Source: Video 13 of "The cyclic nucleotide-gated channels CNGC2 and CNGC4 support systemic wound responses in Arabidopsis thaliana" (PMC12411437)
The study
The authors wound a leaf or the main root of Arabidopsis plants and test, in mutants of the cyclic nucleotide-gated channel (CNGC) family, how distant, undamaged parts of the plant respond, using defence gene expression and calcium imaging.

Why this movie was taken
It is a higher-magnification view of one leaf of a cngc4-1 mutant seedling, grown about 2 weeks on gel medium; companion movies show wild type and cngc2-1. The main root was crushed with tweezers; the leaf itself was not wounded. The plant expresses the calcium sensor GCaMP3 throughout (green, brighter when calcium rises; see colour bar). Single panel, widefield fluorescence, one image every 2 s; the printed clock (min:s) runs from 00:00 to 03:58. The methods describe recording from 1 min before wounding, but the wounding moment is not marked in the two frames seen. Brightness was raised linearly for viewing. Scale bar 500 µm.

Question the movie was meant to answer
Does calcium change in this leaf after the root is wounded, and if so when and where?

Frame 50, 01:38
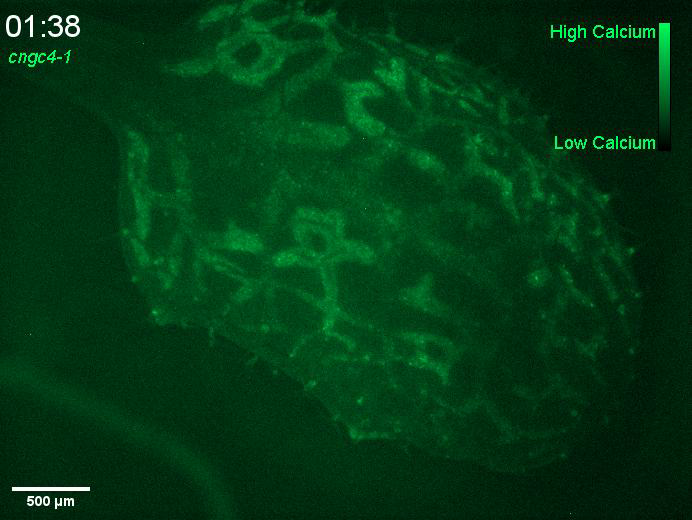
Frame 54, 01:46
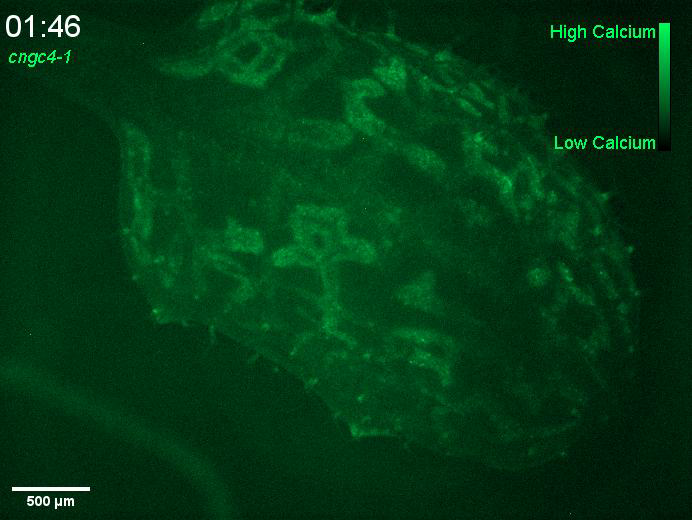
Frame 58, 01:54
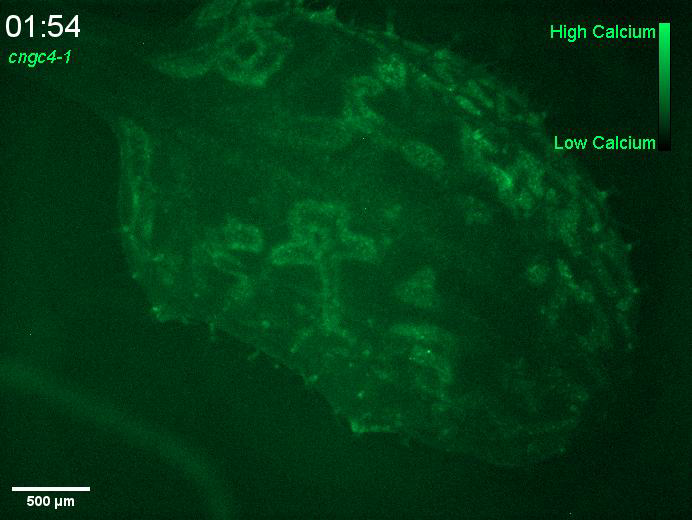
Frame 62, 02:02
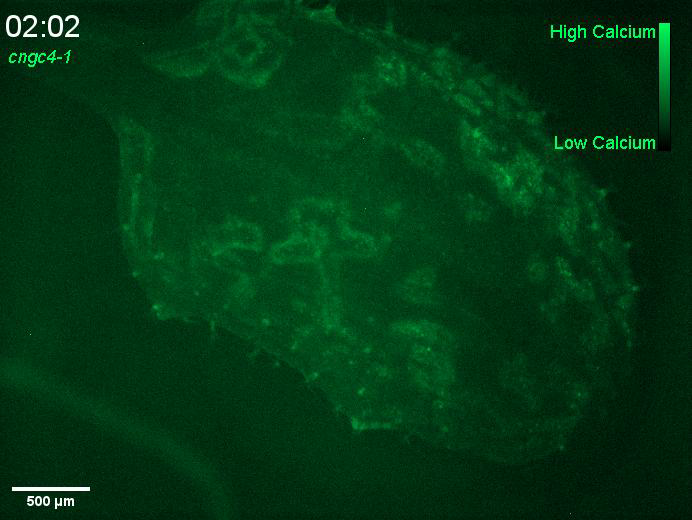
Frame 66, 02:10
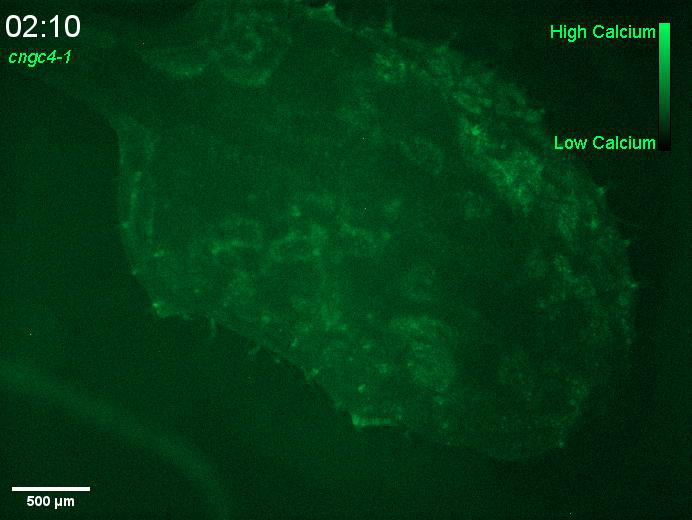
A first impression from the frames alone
Outward calcium spread turns into hollow fronts: cells beside the vein recover first, then the rim stalls and fades in place. Seen in frames: bands that were solid at 01:32-01:38 gain a dim axis by 01:46. By 01:54-02:02 they are outlines around dim interiors, and the outer edges then barely move until the rims break up by 02:10. Known: a substance leaking from a vein should be most concentrated beside the vein. Inference: the cells nearest the source switch off while trigger is probably still there, through channel desensitisation, refractoriness or boosted calcium export, or the vein reabsorbs the trigger. A stall at a repeatable distance would distinguish a diluted diffusing trigger from a fully self-renewing relay. The background does not predict hollowing.

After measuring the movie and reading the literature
Leaf calcium bands hollow out from the vein
After a root wound, calcium in an undamaged leaf rises first at the veins and spreads outward, and the vein side also recovers first, so in places the bright band turns into an outline; why it switches off there was not tested.

What cannot be answered comes first: nothing in this movie measures the trigger, so why calcium switches off beside the vein is untested. The stall also failed in one of the five named places and could not be read in another.

When the root is crushed, calcium in this leaf lights the vein network, the lit veins widen into bands, and some bands become outlines. The leaf slides about 160 um during the event, so I realigned frames on static bright spots to 1-2 px. The hollow survives. The rim outshines the axis in 0% of 99 vein tiles at frame 47, 83% at 62 and 89% at 66; randomly shifted axes give 49-50%, and +-2 px misalignment leaves 73-90%. It is clear in three of the five named structures and weak in the stalk and oval. A small offset of 1.5 grey levels lasts to frame 83, against 4.1 at the height of the effect.

The sturdiest result is the order. Rim onset is later in 92 of 95 tiles and rim recovery in 93 of 95, by 7.5 and 14 s. So the vein side recovers first largely because it started first. About half of the recovery lag is onset lag; the rest is a longer response farther out, 4 s in single pixels (83 of 98 tiles). In block, curl and stalk the outer edge halts at about 50-90 um; in the oval it keeps going.

Wild type repeats the order (96 of 97) and the hollow (87% at frame 75, 8.0 grey levels). cngc2-1 repeats the order (89 of 89), but its hollow is no deeper than its lasting offset. This is one leaf per genotype.

A transient of limited duration, started in sequence, describes this. In a toy model, a direct readout of a diffusing substance hollows only if the vein becomes a sink. So either the cells end the response or the trigger is removed; a trigger sensor or second pulse is needed to tell.

The source paper reports the limited outward spread in both mutants, and its Fig. 6C shows this leaf's curl as an outline at 60 s, without comment in the passages read. Bellandi and colleagues described waves leaving veins of unwounded leaves as a travelling peak that slows, with limited range and a coincident glutamate front. That is essentially this finding. What is left is a modest detail: recovery lags more than onset.

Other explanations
1. Vein withdraws the trigger and calcium reads its local level. For: a toy diffusion model hollows only when the source becomes a sink (arbitrary parameters); recovery lags more than onset. Against: no independent evidence of a sink. 0.25; needs a trigger sensor.

2. Vein-side cells have a shorter transient than mesophyll. For: duration is longer at the rim (83 of 98 tiles). Against: about half of the lag is already in the onset, and duration rises gradually with distance. 0.4 as a contributor, below 0.1 alone.

3. Longer exposure at distance to a spreading, diluted pulse. Fits the lengthening; not tested. 0.4 as a contributor.

4. Lower lasting brightness along veins after the event. For: rim exceeds axis by 1.5 grey levels even at frame 83, and in cngc2-1 this is as large as the hollow. Against: in cngc4-1 and wild type the hollow is 4.1 and 8.0 levels, then shrinks to 1.5. 0.05 for cngc4-1 and wild type; 0.4 for cngc2-1.

5. Drift or focus. Against: raw frames, realigned frames, shifted-axis null and +-2 px test. Below 0.03 for the hollow; drift does bias widths.

6. Vein core dim from the start. Against: raw frames 41-45 show the core bright; tile counts support this but are partly built in by axis choice. Below 0.03.

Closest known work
Nearest, opened in passages: PMC9586480, Bellandi et al. 2022. Distal waves leave the veins of unwounded leaves or cotyledons as a travelling peak that slows with time; peak and front are tracked on transects perpendicular to veins; an apoplastic glutamate front coincides with the calcium peak; limited range is ascribed to the amount of agonist. Same: an outward-moving peak, which implies a dimmer zone behind it, and a limited range. Differs: in the passages read, no recovery time by distance, no lengthening of the response with distance, no cngc mutants. Left as new: only that recovery lags more than onset.
PMC12411437 (source, opened): limited spread in both mutants; recovery order not described.
PMC5853299 (not opened; abstract): regulation of the calcium pump ACA8; background only.
PMC12054841 (not opened; abstract): pressure-driven flow of elicitors as another driver.

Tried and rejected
Phase correlation saw almost no drift because it locked onto fixed camera pattern; the next attempt also under-corrected, and its timing table, with a misleadingly constant 30 s duration, is discarded. A check returned nothing. A check stopped at the oval; a check completed oval, ring and the other movies' edges, and showed that the stall fails in the oval. My earlier rim durations (38.5 s cngc4-1, 50 s wild type) came from ring averages and are inflated; single-pixel differences replace them. The late 78-89% figures are partly a lasting offset. Distances beyond about 70 um mix neighbouring veins. Time-versus-distance-squared fits did not favour pure diffusion. One search for refractoriness found no paper testing it here.

